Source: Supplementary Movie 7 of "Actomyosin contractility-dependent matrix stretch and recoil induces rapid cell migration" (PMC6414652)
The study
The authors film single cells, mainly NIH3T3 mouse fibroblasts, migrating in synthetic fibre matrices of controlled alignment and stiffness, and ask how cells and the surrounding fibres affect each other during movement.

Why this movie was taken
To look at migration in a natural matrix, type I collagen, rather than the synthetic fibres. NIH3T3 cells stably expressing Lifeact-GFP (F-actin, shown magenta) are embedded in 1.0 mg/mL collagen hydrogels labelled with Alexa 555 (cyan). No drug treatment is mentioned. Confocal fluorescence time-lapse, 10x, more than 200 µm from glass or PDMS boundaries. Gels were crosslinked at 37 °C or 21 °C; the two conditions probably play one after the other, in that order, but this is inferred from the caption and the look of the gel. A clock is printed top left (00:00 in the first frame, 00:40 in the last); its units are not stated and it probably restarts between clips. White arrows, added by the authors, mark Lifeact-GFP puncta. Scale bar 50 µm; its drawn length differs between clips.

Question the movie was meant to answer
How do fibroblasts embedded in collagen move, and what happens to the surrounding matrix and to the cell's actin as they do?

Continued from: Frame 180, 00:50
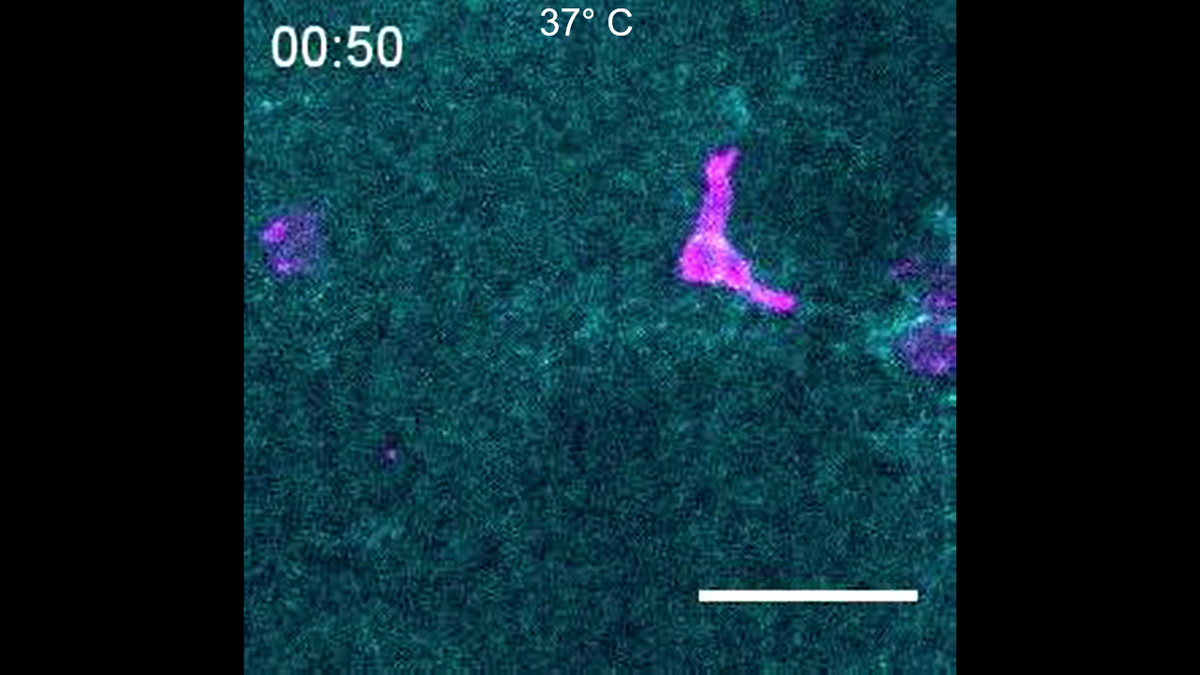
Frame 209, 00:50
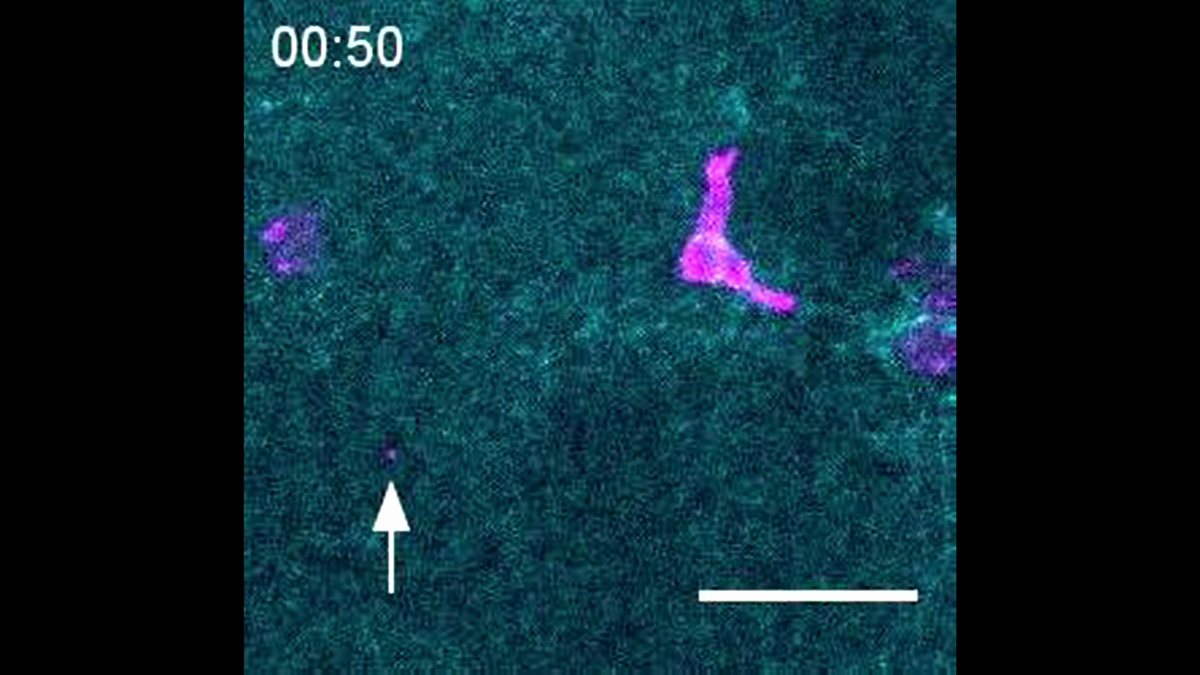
The fibroblast shows no new behaviour here. The same time point is still held at 00:50, and the only addition is the authors' arrow, which marks the Lifeact-GFP spot left where the compact pole was anchored. The authors describe such puncta as separated from the cell, which fits the lack of any bridge in this plane.

If it is a fragment, the grip on collagen at this spot probably held, and the cell's own membrane and cytoskeleton tore behind it. Adhesions elsewhere along the tail may still have let go. Other fibroblasts leave integrin-anchored membrane from their retracting rear, on glass and on the fibres of 3D collagen (PMC10431708). In the authors' synthetic fibre matrices, a Lifeact-GFP punctum likewise stays with the matrix as it recoils away from the cell. The spot here is much dimmer than the actin-rich tip before it, so most of the tip's F-actin probably retracted with the cell or disassembled, although a shift out of focus would also dim it.

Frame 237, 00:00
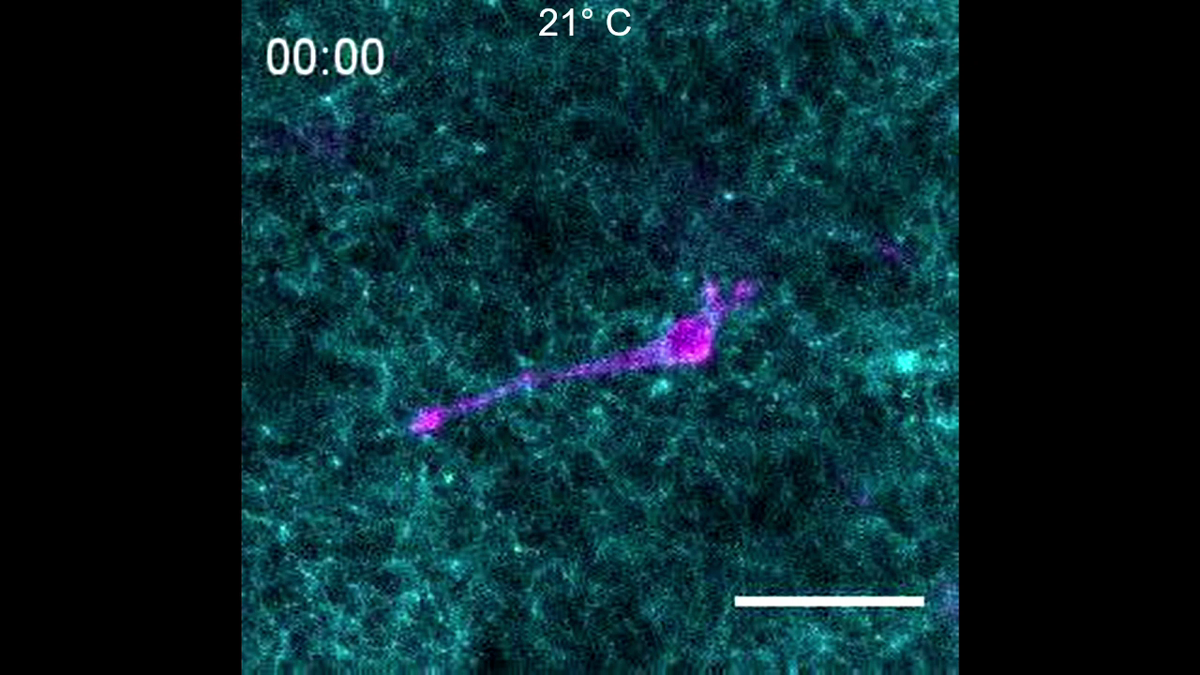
The movie now restarts with a different fibroblast in collagen gelled at 21 °C, as the label confirms, so nothing here continues the earlier cell's release. The collagen forms a coarser network of bright strands and clumps around darker gaps. In other work, lowering the gelation temperature made collagen more porous and uneven, but fibrils were seldom bundled at 21 °C and became so mainly in still colder gels (PMC4643399). The cell here probably has wider gaps between its footholds, without each foothold necessarily being a thicker or sturdier fibre.

The fibroblast spans about 95 µm, with its thick body near a pole bearing two short branches and a thin process of about 70 µm ending in a Lifeact-GFP-rich knob. This resembles the first cell before its rear came away, so the process may be a tail under tension, but a single time point cannot show direction or load. A small swelling partway along it could be an intermediate grip on a fibre.

Collagen signal overlaps the process and flecks the body's edges, hinting at gathered fibrils, though this patchy gel makes chance overlap likely.

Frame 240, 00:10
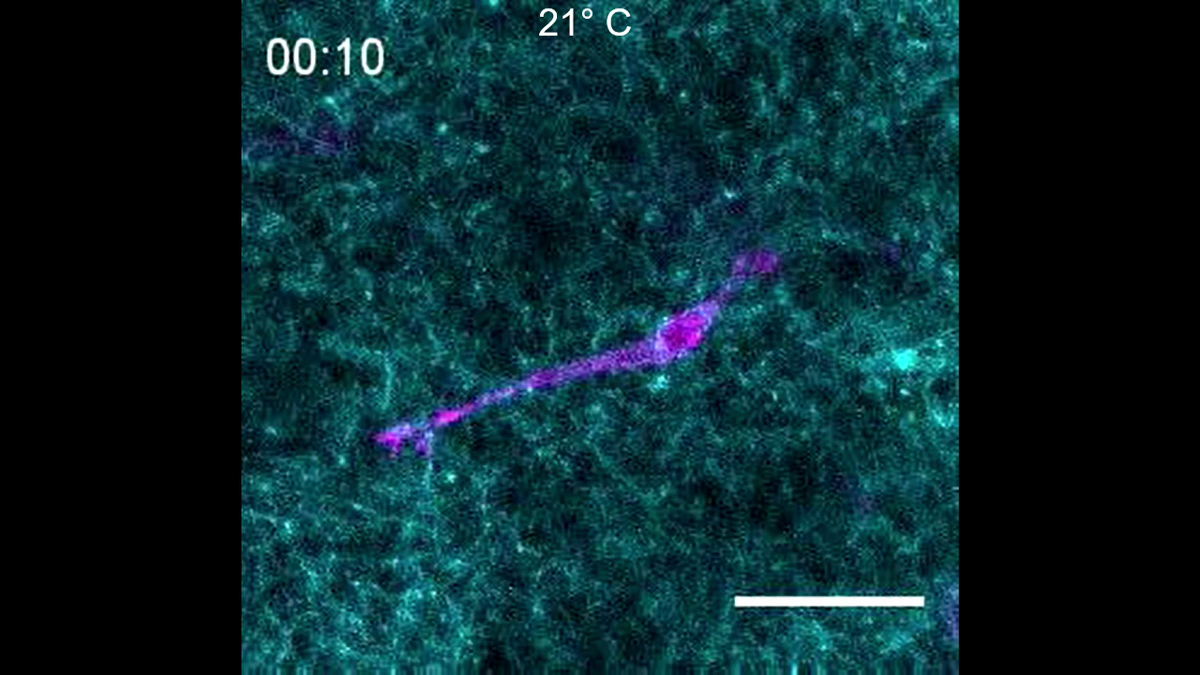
The fibroblast is stretching at both ends, from about 100 to 117 µm, and drawing collagen in as it does so, while its body shifts only about 2 µm. The long process grows about 9 µm past its old knob and splits into a Lifeact-GFP-rich tip and a short side prong, so it is not merely a passive tail. A bright actin spot lies about 5 µm behind the old knob, either F-actin moved rearward or newly assembled there.

At the opposite pole, two short branches give way to one arm about 9 µm longer with a broad end, probably one probe winning while the other retracts. The body narrows as the adjoining process thickens, suggesting that contents are being drawn along it.

The gel beyond each pole moves about 1 µm toward the cell, bringing the two sides roughly 2 µm closer along its length, so both ends are probably gripping and pulling while they extend. A collagen strand running from the side prong looks sharper and straighter than the haze there before, consistent with the prong pulling a fibre taut, though a slight focus change could reveal it too.

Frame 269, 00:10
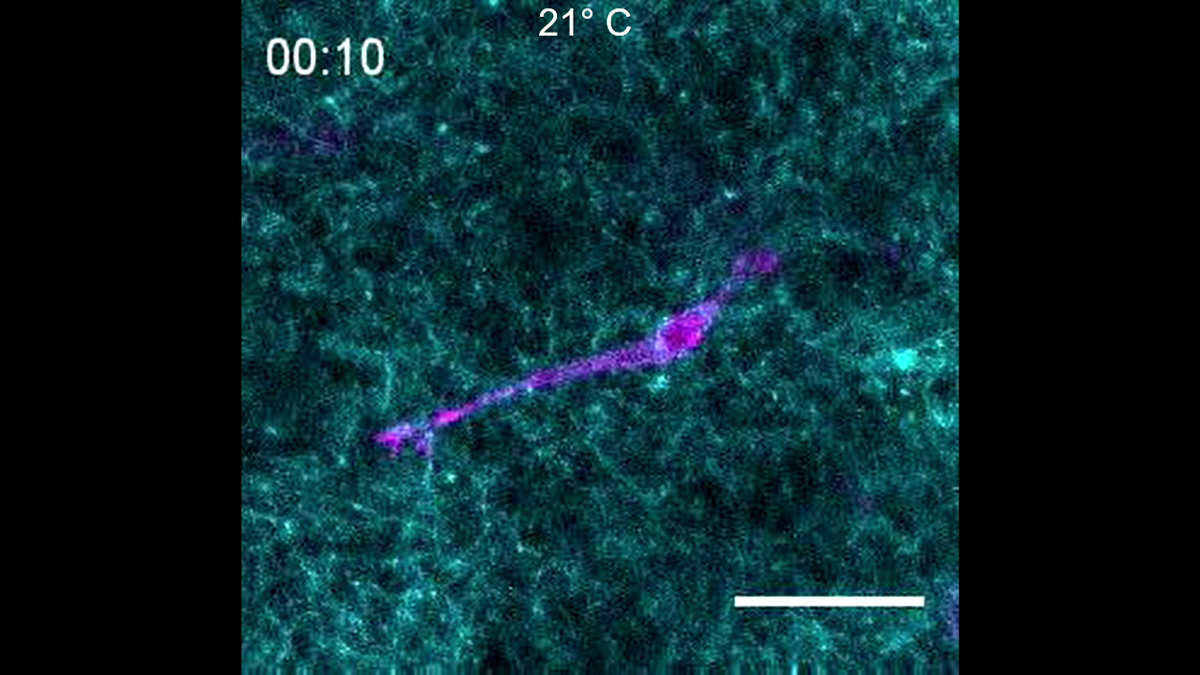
The fibroblast shows no new behaviour here, because the same time point is being held: the clock stays at 00:10, and the cell, its Lifeact-GFP pattern and the collagen are unchanged. The stillness therefore does not show that the stretched cell has stalled, and which pole extended first remains unknown.

The held view does show that the two poles differ. The long process carries compact, Lifeact-GFP-rich spots at its tip and just behind the side prong, whereas the opposite arm ends in a broad, dim, even pad. Probably F-actin is more concentrated at the long process's end, perhaps where it grips fibres, but an arm tilting out of the focal plane would look just as dim and smooth. The collagen strand at the side prong runs steeply across the cell's long axis, so if it is under tension, it would act mainly as a sideways anchor rather than pull the cell along its length.

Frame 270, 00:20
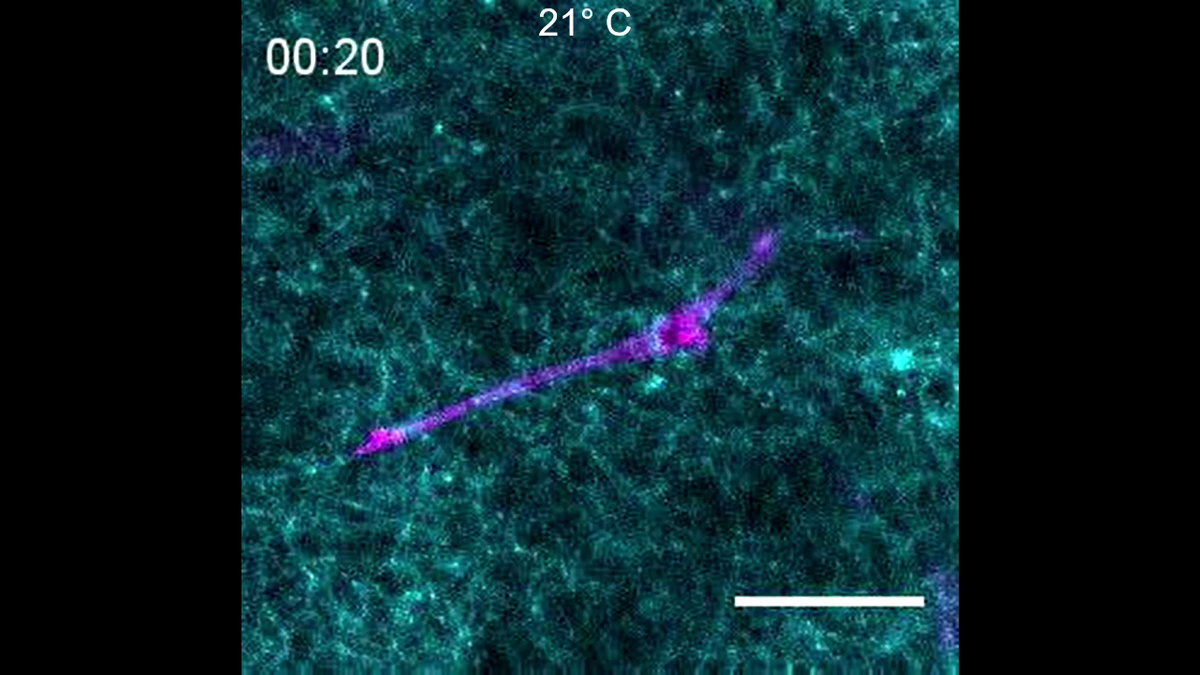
The fibroblast is concentrating its long process into a single lead and stretching further at both ends, from about 117 to 124 µm, while its body stays within about 1 µm of its place in the gel. The side prong has gone, and the separate actin spot behind it has given way to one spear-shaped, Lifeact-GFP-rich tip about 6 µm farther out. Probably the prong retracted and actin assembly now favours the tip. The process behind it is smoother and straighter, as expected if it is under tension.

The gel beyond the long process moves in by slightly under 1 µm, while the gel beyond the opposite arm hardly moves, so the inward pull continues weakly and mainly at the long end. The collagen strand at the prong is no longer distinct. Its loss along with the prong supports my idea that the prong held it taut, though refocusing could hide it too. Collagen signal now overlaps the process just behind the tip, perhaps fibrils drawn in there.

The opposite arm lengthens by roughly 4 µm and its pad narrows, so neither end has yielded. A small actin-rich bulge appears on the body's flank, possibly a new probe.

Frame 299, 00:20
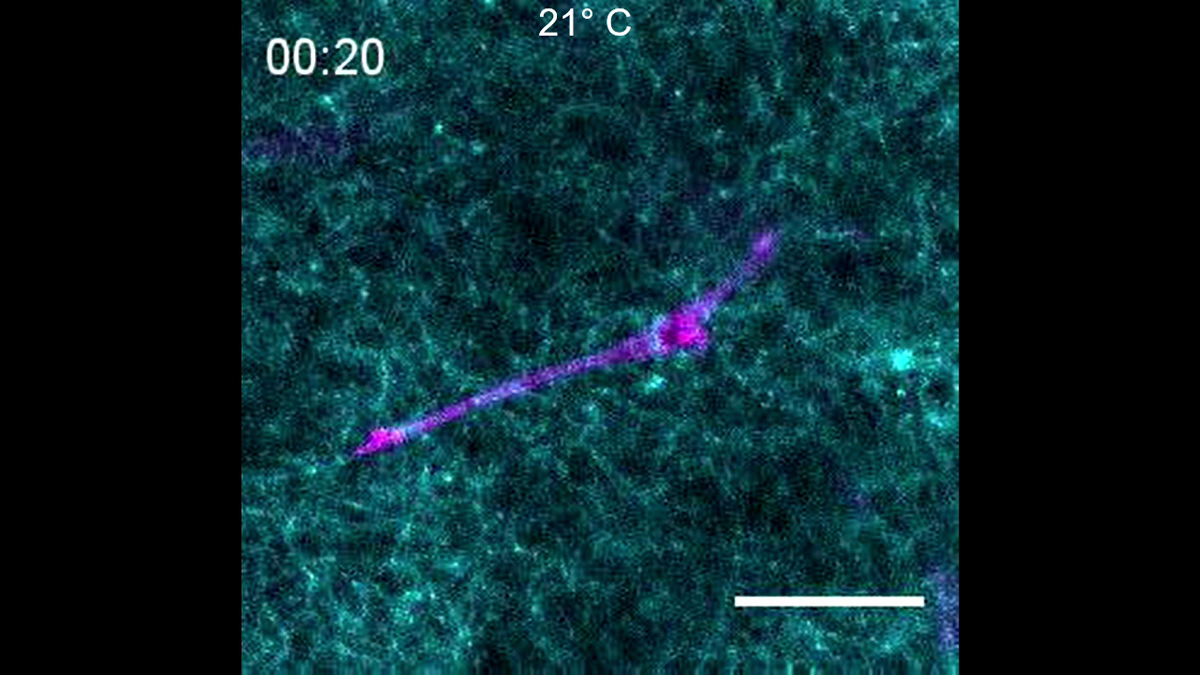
The fibroblast shows no new behaviour here, because the same recorded time point is being held: the clock stays at 00:20, and the cell, its Lifeact-GFP pattern and the collagen are unchanged. The stillness therefore does not show that the long process has gripped firmly or that the two ends are in balance.

The held view does show that the cell bends at its body, which sits roughly 12 µm off the straight line between its tips. If both ends are pulling, the body should be drawn toward that line, so something probably holds it sideways. The actin-rich bulge lies on the outer side of this bend, so it could be an anchor on nearby collagen as well as the new probe I suggested. No taut strand runs from it, however, and a body that is simply wedged in the network, or a cell following a curved gap, would look the same.

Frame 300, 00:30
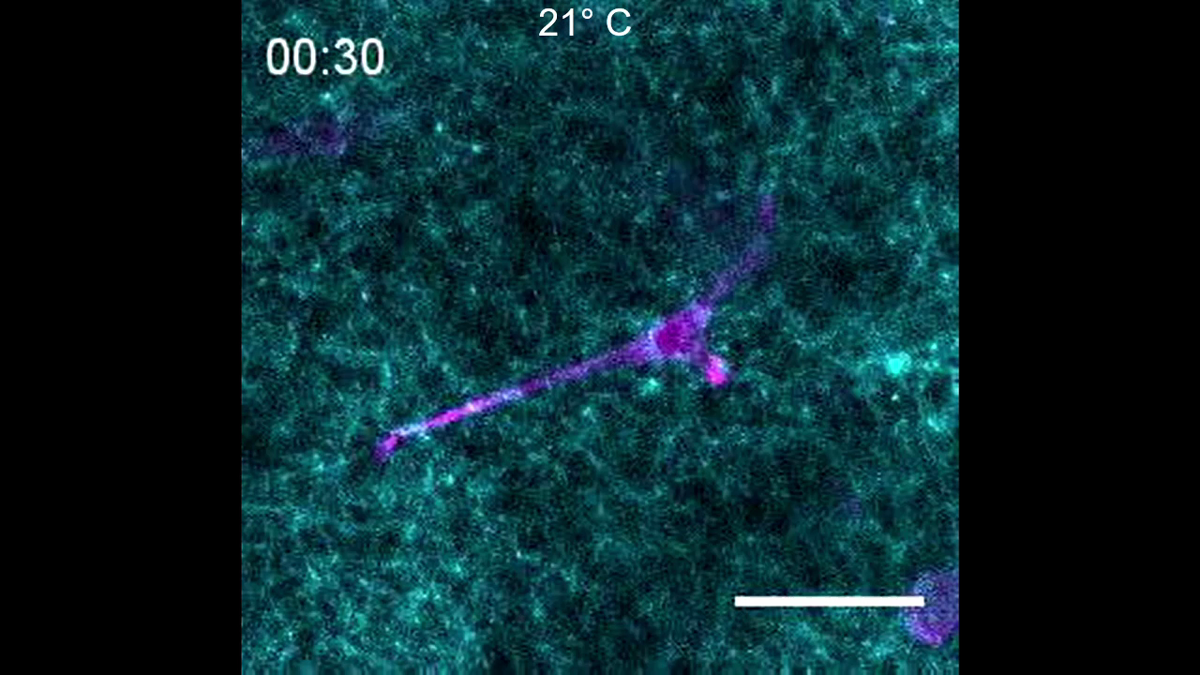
The fibroblast is turning its flank bulge into a third protrusion while the long process shortens, so my reading of that process as the single lead was premature. The bulge grows into a stubby branch reaching about 10 µm beyond its old edge, with Lifeact-GFP strongest at its tip and weaker in the body beside it. This supports a new actin-driven probe, though the branch could also be gripping collagen there. The body becomes triangular, as if pulled three ways, but stays put once a drift of about 1 µm is allowed for.

The long process draws in about 7 µm, its tip bends, and an actin-rich streak appears roughly 20 µm behind it. The gel around that tip comes with it, moving about 2 µm toward the body, the strongest inward pull so far on that side. So the end has probably slipped only partly and still holds collagen while actin bundles or flows rearward, though a thicker stretch of process would also look like a streak. The gel beyond the opposite arm moves in by under 1 µm, leaving the two sides 2–3 µm closer.

The opposite arm extends about 10 µm while dimming, either thinning or tilting out of focus. The fork beside the body and the gathered gel now recall the first cell before release, but the long process still spans most of its length.

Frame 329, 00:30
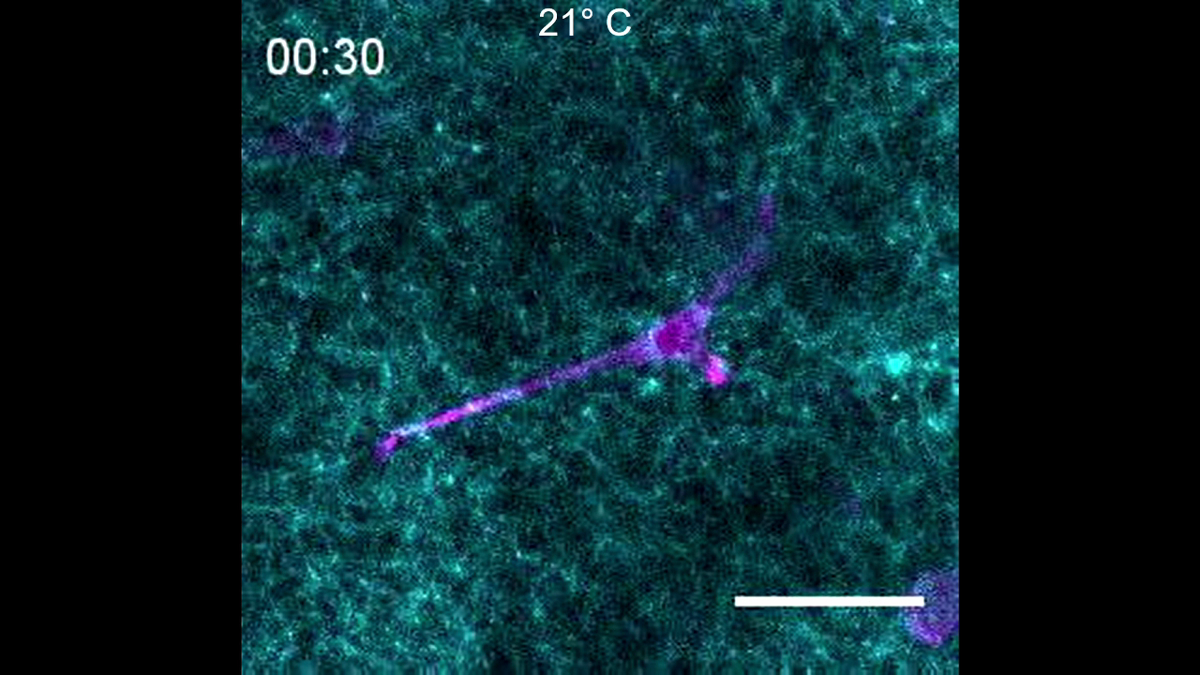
The fibroblast shows no new behaviour here, because the same recorded time point is being held: the clock stays at 00:30, and the cell, its Lifeact-GFP pattern and the collagen are unchanged. The stillness therefore does not show that the new flank branch has gripped or that the long process has stopped retracting.

The held view does show that the flank branch points almost directly away from the direction in which the other two processes would together pull the body if they pulled about equally. This fits my idea of a sideways anchor at the outer side of the bend, and the actin-rich tip could be where it holds collagen. No taut strand runs from that tip, however, so a free probe remains possible.

Along the long process, collagen signal overlaps both ends of the actin-rich streak, perhaps marking fibrils gripped there, though fibres passing above or below would look the same at 10x.

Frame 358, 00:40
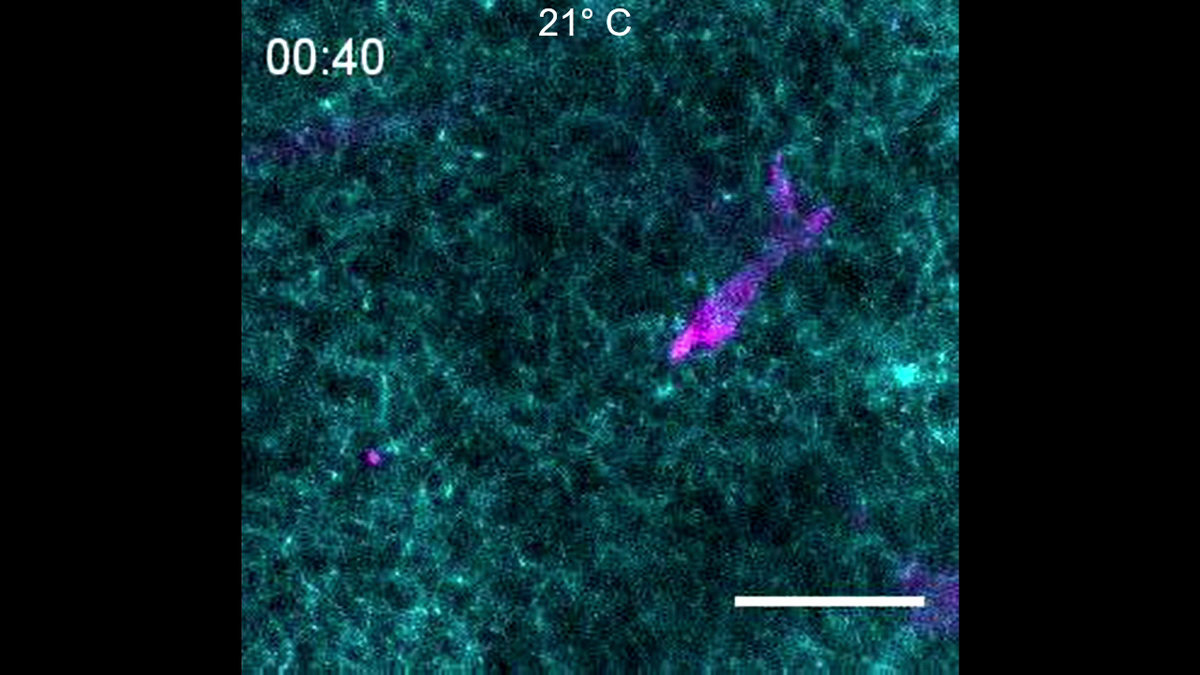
The fibroblast has released its long process and contracted toward the opposite arm, and the gel springs back, repeating here what the first cell did. Its length falls from roughly 125 to 60 µm, and its rear edge now lies about 80 µm from the old tip, while the body advances only 10–15 µm. So the process was a tail under tension, even though it could still extend.

The collagen recoils most around the lost tail, where it moves about 3–5 µm away from the cell once a common shift of roughly 2.5 µm is removed. Gel beyond the front and on the flank moves about 1 µm or more the other way. The two sides separate by about 4 µm, undoing most of the roughly 5 µm drawn in over the three earlier intervals. The tracked patches move together in a pattern that spreads from the cell, which uniform drift cannot produce.

A compact Lifeact-GFP spot remains within about 2 µm of the old tip, with no visible tether, probably a torn-off fragment still gripping collagen. The front splits into two branches, one about 13 µm farther out, while the flank branch is gone, so it was no lasting anchor. F-actin signal is now strongest at the tapered rear, consistent with actomyosin compacting there, though the actin-rich flank branch may have folded into it.

